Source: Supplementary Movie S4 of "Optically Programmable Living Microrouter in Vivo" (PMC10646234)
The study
The authors use scanning optical tweezers (1064 nm laser) in a blood vessel in the tail of living, anaesthetised adult zebrafish. They trap five of the fish's own red blood cells (RBCs), arrange them in a pentagon and scan the laser in circles on each cell to turn it, with direction and speed set separately for each. The aim is to use the resulting fluid flow to act on nearby targets that the laser does not illuminate.

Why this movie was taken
It is part of the tests of what happens to targets already inside the pentagon under different RBC rotation settings. Transmitted white light, 60x water objective, no fluorescent marker. The five elongated cells are the RBCs; the small round objects inside are targets, in these tests cell nuclei extracted from RBCs (radius about 1 µm). The first frame has one target and the last has two, so the file probably joins several clips. The last frame is labelled "Speed: X2"; no clock or scale bar is visible in the two frames seen. Camera maximum 60 frames per second.

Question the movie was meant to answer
How, if at all, do one or two targets inside the pentagon move under different RBC rotation settings?

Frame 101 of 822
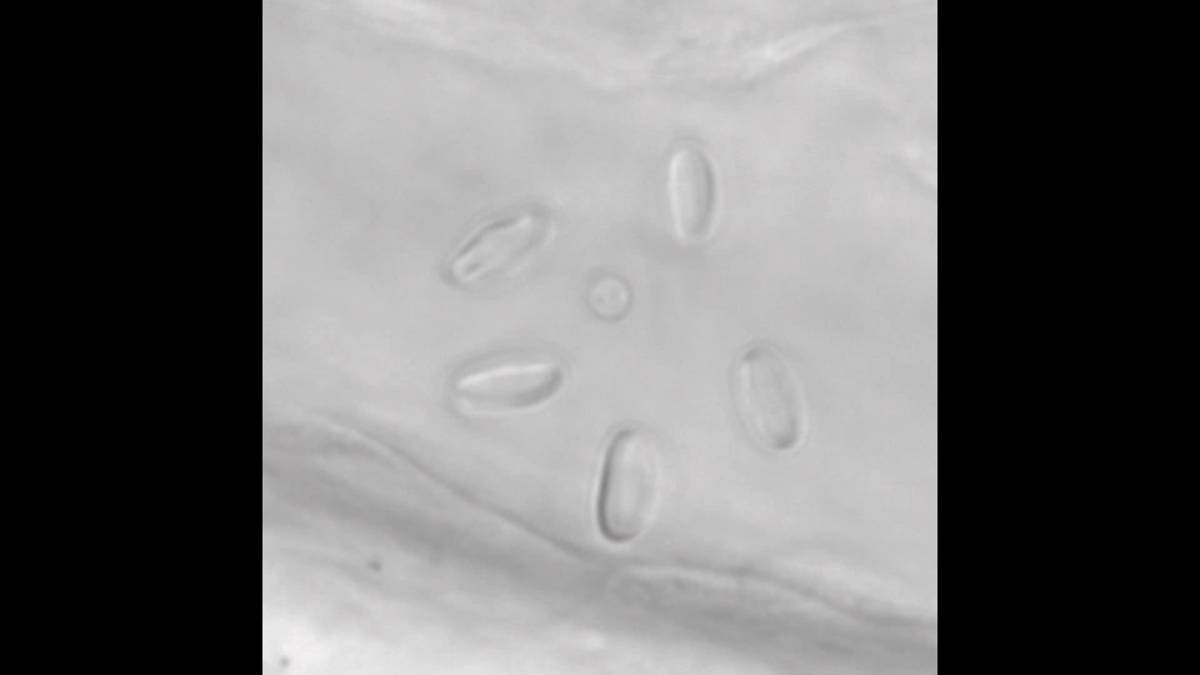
Five of the fish's own red blood cells are being held as small rotors in the plasma of a tail vessel, around a round target that is probably a nucleus extracted from an RBC; the opening card announces anticlockwise rotation of this target. Fish RBCs are nucleated, flattened ellipsoids; the narrow outlines here suggest that several are seen tilted or nearly edge-on. Normally they are carried by the blood, but here optical traps hold each cell in place and the scanning laser can turn it. At this scale viscosity dominates, so a turning cell drags the plasma around it and that flow fades with distance and stops almost as soon as the cell stops. The five flows add together, so opposing contributions can cancel near the middle while unequal speeds or mixed directions can leave a net current. The movie tests whether such currents move a target the laser never touches.

The pentagon is already assembled in the lumen, with vessel wall visible along both sides and no other blood cells between them. The target sits slightly off-centre, toward the gap between two RBCs, and touches none of them, so the RBCs could push it only through the plasma. The cells' long axes point in different directions, which fits independent control, but one frame cannot show whether they are turning, or which way.

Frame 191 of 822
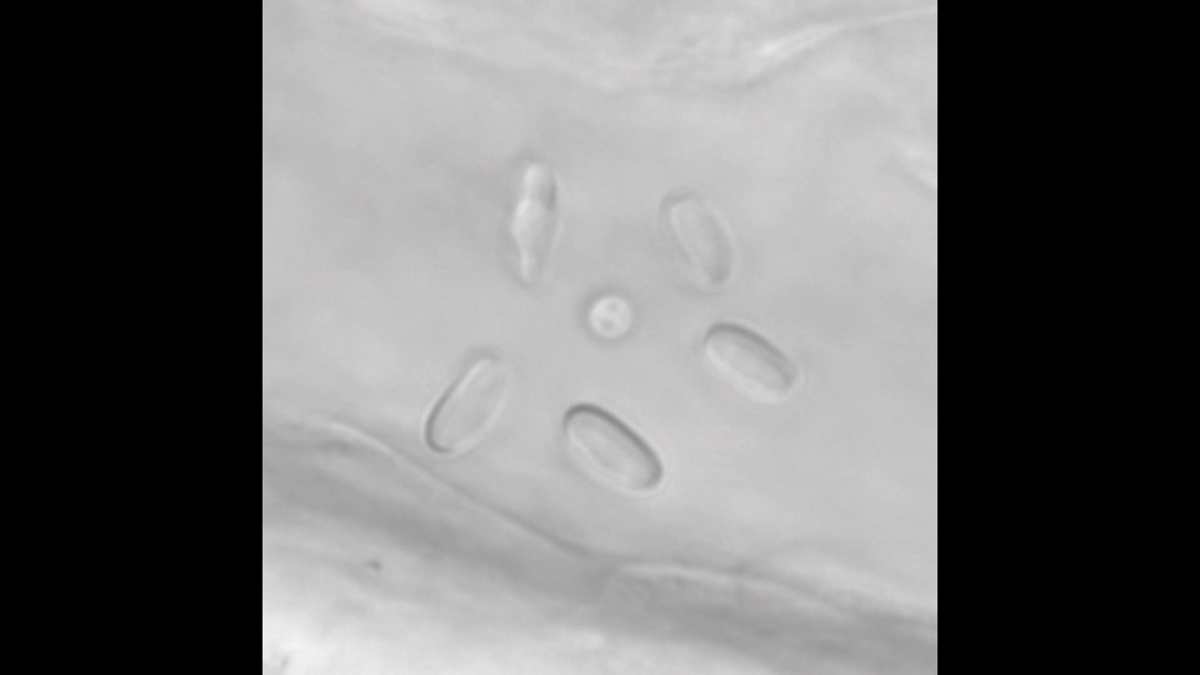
All five RBCs now act as rotors, turning clockwise once about every 12 frames, if each takes the shorter way between closely spaced moments. Each trap carries its cell's centre around a small circle while the long axis turns at the same rate, so the cells revolve and spin together, somewhat out of phase.

The untouched target answers counterclockwise in three ways. On each stroke it makes a loop about two-thirds of its diameter wide. These loops add up to a slower circuit of similar width: it first stays put for about 40 frames, then moves toward the wall-side RBC, across, and back, ending about half a diameter from its start and nearer the middle. Two dark spots inside it also turn through about 230°, so the nucleus spins as well as orbits. That opposite sense fits drag through the plasma: the inward-facing sides of clockwise rotors all push fluid counterclockwise around the interior, like gears turning an idler. With no sustained drift outward, the flow recirculates it.

The lumpy RBC probably shows its nucleus bulging between thin, edge-on margins, though trap deformation is possible.

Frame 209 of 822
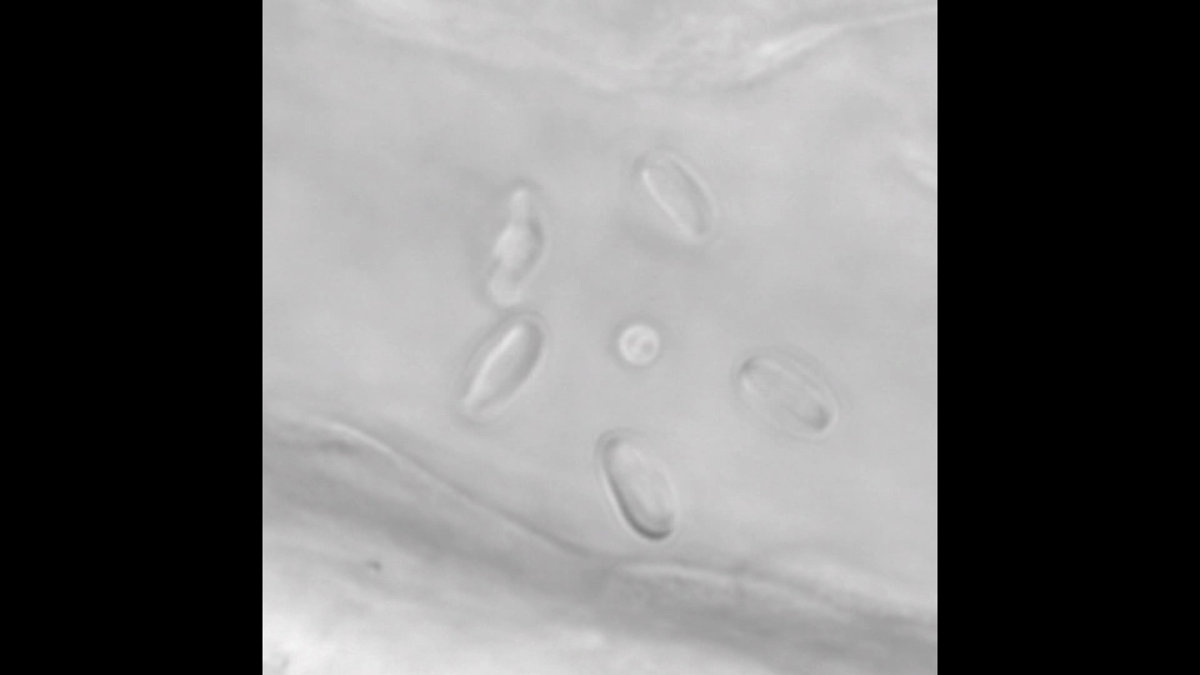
All five RBCs keep turning clockwise on one shared stroke of about 12 frames, and the target answers each stroke with a small counterclockwise loop plus a net shift. The cells return to nearly the same positions and tilts each turn, and the two nearly meet end to end once per cycle before parting.

At matching phases, the target sits about a quarter to half its diameter further on after one turn, mainly toward the wall-side RBC, crossing the pentagon's middle without touching a cell. It swings away from the near-meeting pair as one of them sweeps inward, probably carried by displaced plasma. Its two dark spots turn a further 80° or so counterclockwise, so the swirl spins it throughout, even while its centre shifts back and forth. Since Stokes flow has essentially no inertia, the net shift probably reflects incomplete cancellation over a turn, although residual vessel flow could contribute.

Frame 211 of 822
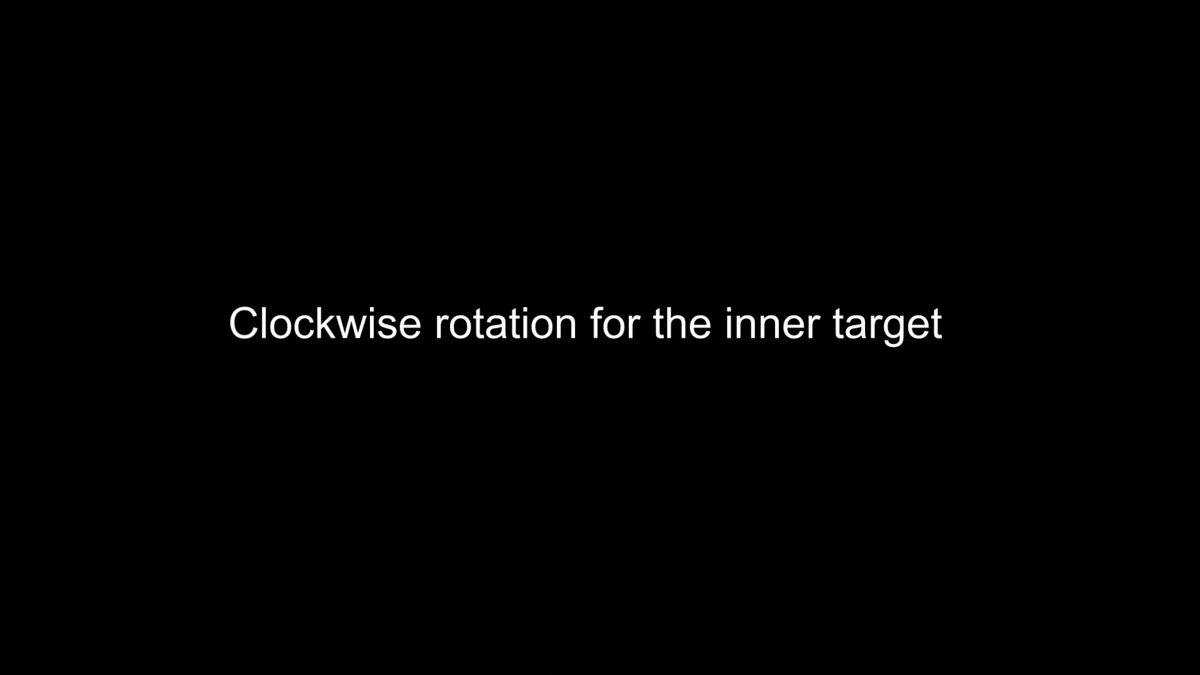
No cells are visible at this moment: a title card ends the first clip and introduces a test labelled "Clockwise rotation for the inner target". It shows no new response, and positions cannot be followed across the cut, so the target's net shift toward the wall-side RBC has no visible outcome here.

The card does give the gear idea a test. If drag from the rotors' inward-facing sides drives the target, the RBCs should now circle counterclockwise to send plasma clockwise around the interior. If they still circle clockwise, that explanation would need revising, perhaps in favour of unequal speeds or phases among the cells.

"Rotation" could mean the target orbiting within the pentagon or spinning about its own centre. In viscous flow a free particle is carried by the current and turned by the local swirl, and the first target did both in the same sense. If the swirl reverses, both orbit and spin should reverse.

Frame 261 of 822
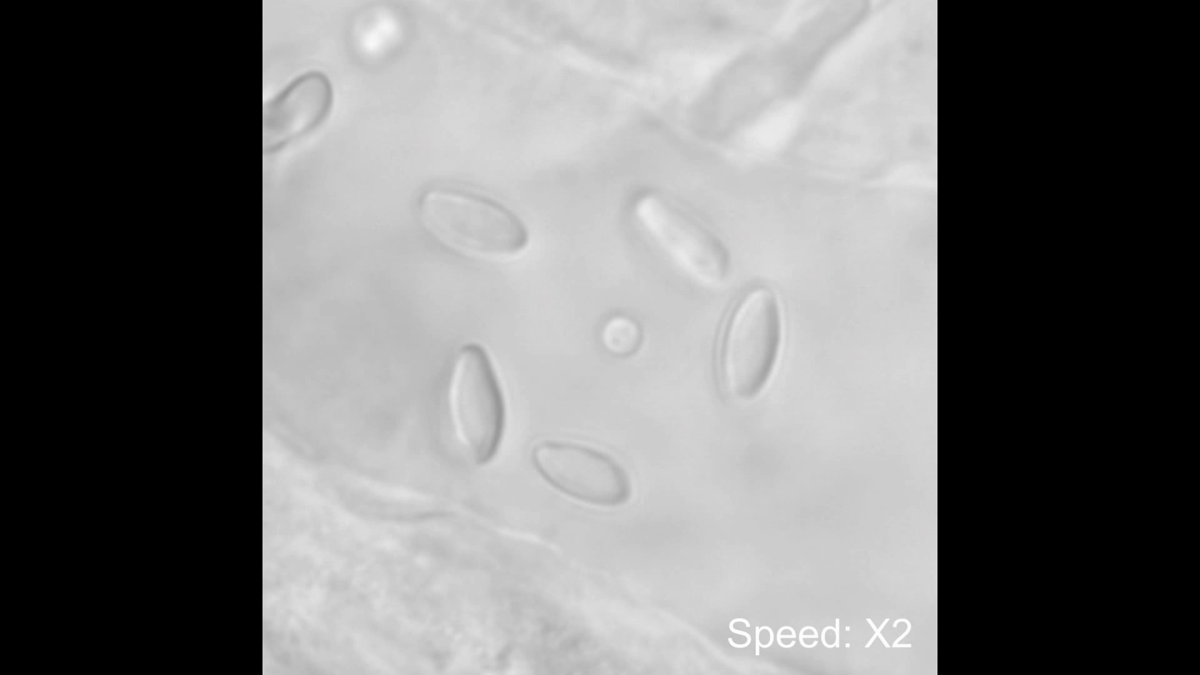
The five RBCs are again held in a pentagon around one untouched target for the clockwise test, but this single view after the title card cannot show which way the cells or target turn. The reversal that the gear idea predicts is therefore still untested.

The target lies slightly off-centre, toward the two RBCs whose ends nearly meet. In viscous plasma, flow weakens with distance, so that pair should probably push hardest on it, while the farther cells may cancel less of that push than they would at the centre. An off-centre start could make any orbit lopsided.

The target still shows two faint dark spots, so its spin should remain readable as well as its orbit. Another blood cell, bent and apparently untrapped, lies in the lumen outside the pentagon. If it is free, its drift would help separate residual vessel flow from rotor-driven flow, while no drift could also mean that it adheres to the wall.

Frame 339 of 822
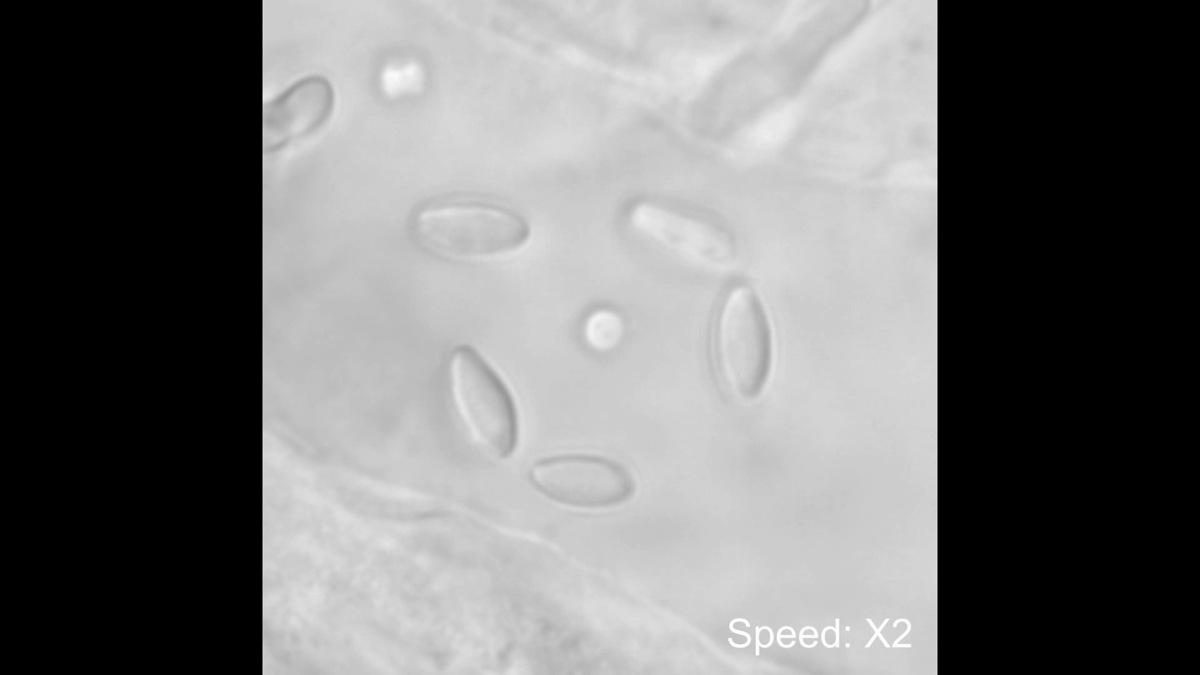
The RBCs have reversed, and so has the target: all five cells now turn counterclockwise, about once every 13 frames, and the plasma carries the target clockwise. The gear idea predicted exactly this, so shared drag from the inward-facing sides is now well supported. Each cell makes full turns while its centre circles at the same rate; the direction assumes the shorter way between closely spaced moments.

The target makes a clockwise loop about half its diameter wide on each stroke, and these build one slower clockwise circuit about one diameter wide around the middle, complete after roughly 50 frames. It then lingers a little off-centre. Its two faint spots also turn clockwise, by more than half a turn, so spin reverses together with orbit. It brightens, most clearly in the second half, probably because, being untrapped, it shifts in depth.

Outside, a small unidentified body drifts toward the pentagon, mostly late, while the bent RBC barely moves, perhaps stuck to the wall. Since the target circles while that body drifts, uniform vessel flow alone cannot explain its path.

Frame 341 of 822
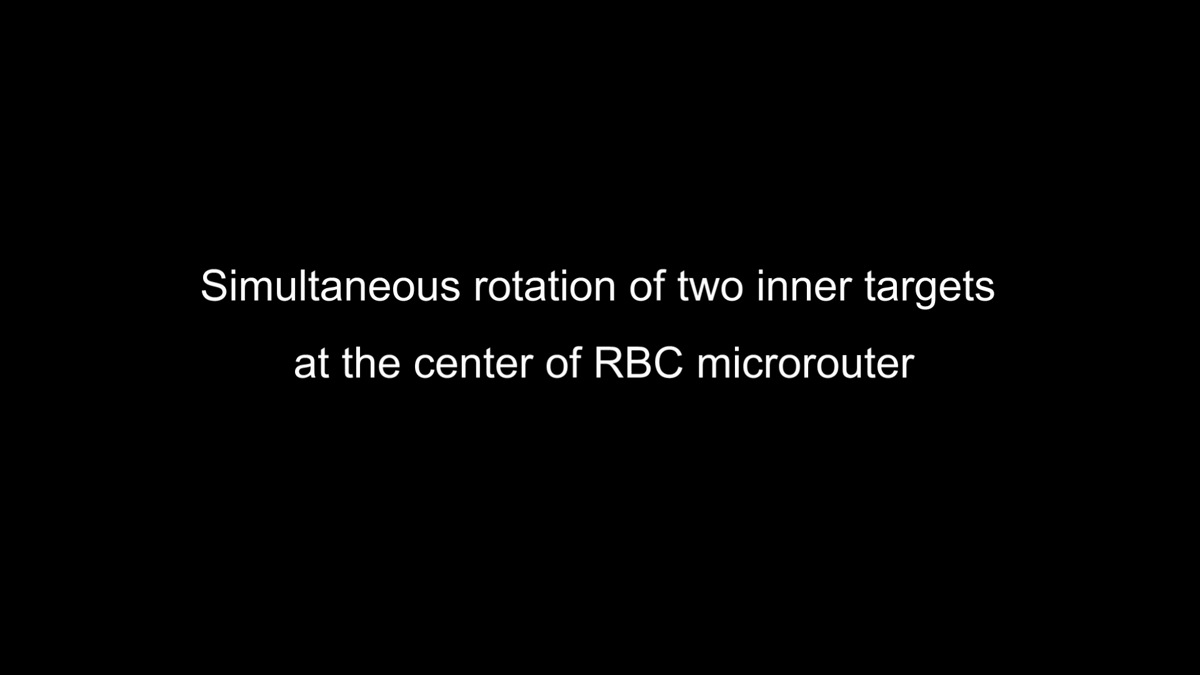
No cells are visible now: the clockwise clip has ended and a title card introduces "Simultaneous rotation of two inner targets" at the centre of the "RBC microrouter". The first target's fate past this cut is unknown. The two clips just seen form a matched pair, because reversing the RBCs reversed the target, so the gear idea enters this test with good support.

Two targets sample the plasma at two places at once, so they can tell a swirl from a drift. If the five RBCs set up one shared vortex, the targets should circle a common centre in the same sense, staying on opposite sides if they start there. A uniform current would instead carry both the same way, while currents from single nearby RBCs could move them differently. Each target also disturbs the plasma around the other, so close neighbours should influence each other without touching. If they stick together, they would probably turn as one dumbbell, which would make spin easy to see.

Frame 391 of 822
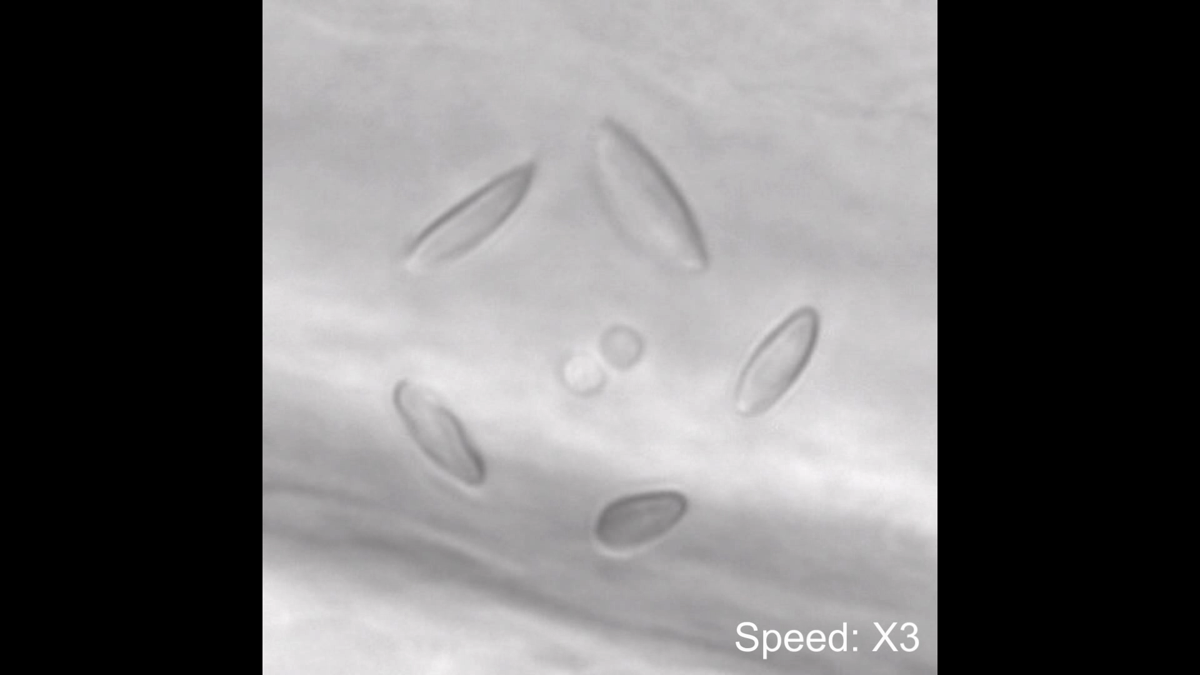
Two untouched targets now sit side by side at the middle of the five-RBC ring, straddling its centre, so the plasma there is being probed at two points. This is the first view after the title card, so it cannot yet show whether the cells or targets are moving.

The position matters because near the centre of a balanced ring, the pushes from the five rotors should largely cancel as drift but can still add up as swirl. The pair should then turn about its midpoint while staying in place. If the rotors are unequal, it should also wander.

The targets nearly touch in outline, but one is brighter than the other, probably because they lie at different depths, so real contact or sticking is uncertain. The contrast may help tell them apart, unless they change depth as they move. Playback is sped up threefold here, so motion per frame is not true speed.

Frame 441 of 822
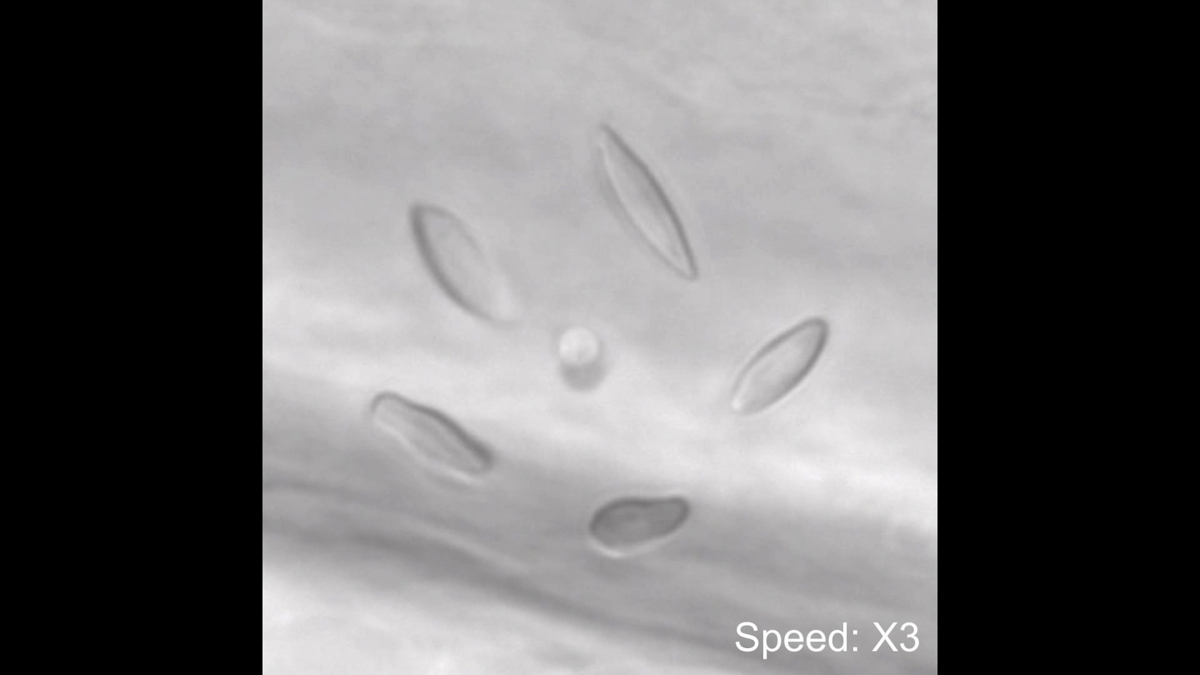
The rotor-driven plasma is turning the two untouched targets around each other, through about 240° counterclockwise in 50 frames. They stay on opposite sides of a shared midpoint, with the paler and darker one still distinguishable. This favours a shared swirl over a uniform current, which would translate the pair without turning it. The turning is uneven, slowest around the middle of the interval. The midpoint also makes a loop about one target diameter across and ends somewhat over half a diameter from its start, so the five pushes do not cancel fully.

The targets' outlines now overlap, so they must be partly stacked in depth. They may be a tilting stuck pair or free neighbours closing laterally; contact remains unproven.

All five RBC centres circle clockwise, about once every seven frames if each takes the shorter way round, which again fits the gear idea. The cells do not follow equally well. One on the side away from the wall repeatedly turns its broad face, so it tumbles out of plane, and its long neighbour probably turns only about half as fast as its centre circles, slipping behind its trap.

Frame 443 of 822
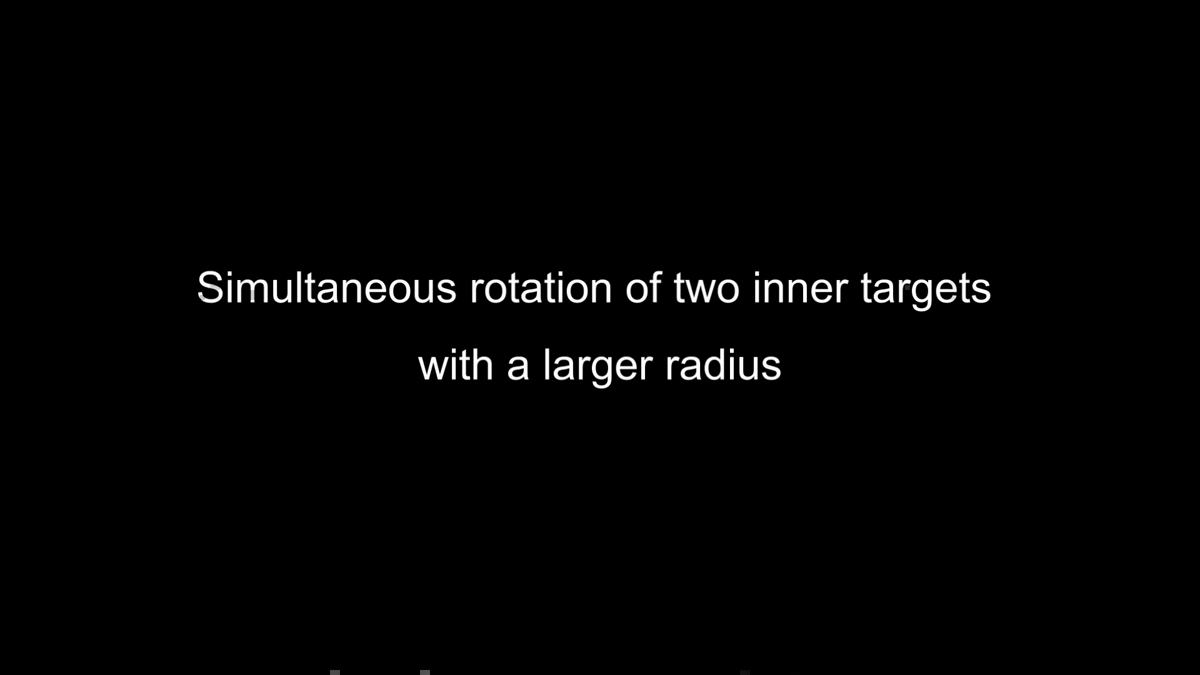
No cells are visible now: the close-pair clip has ended, and a title card introduces "Simultaneous rotation of two inner targets with a larger radius". Whether that pair was stuck together or merely close stays unresolved.

"Radius" most likely means a wider orbit, although bigger targets are possible. A wider orbit would help with the sticking question, because two targets separated by clear plasma cannot be a rigid dumbbell; if they still circle a common centre in the same sense, the rotor flow must carry each one. It would also probe plasma closer to the RBCs, where each cell's own flow is stronger and less averaged with the others. The targets should then follow a lumpier path, probably speeding up as they pass a rotor, and could be drawn out through a gap between RBCs if the ring is unbalanced.

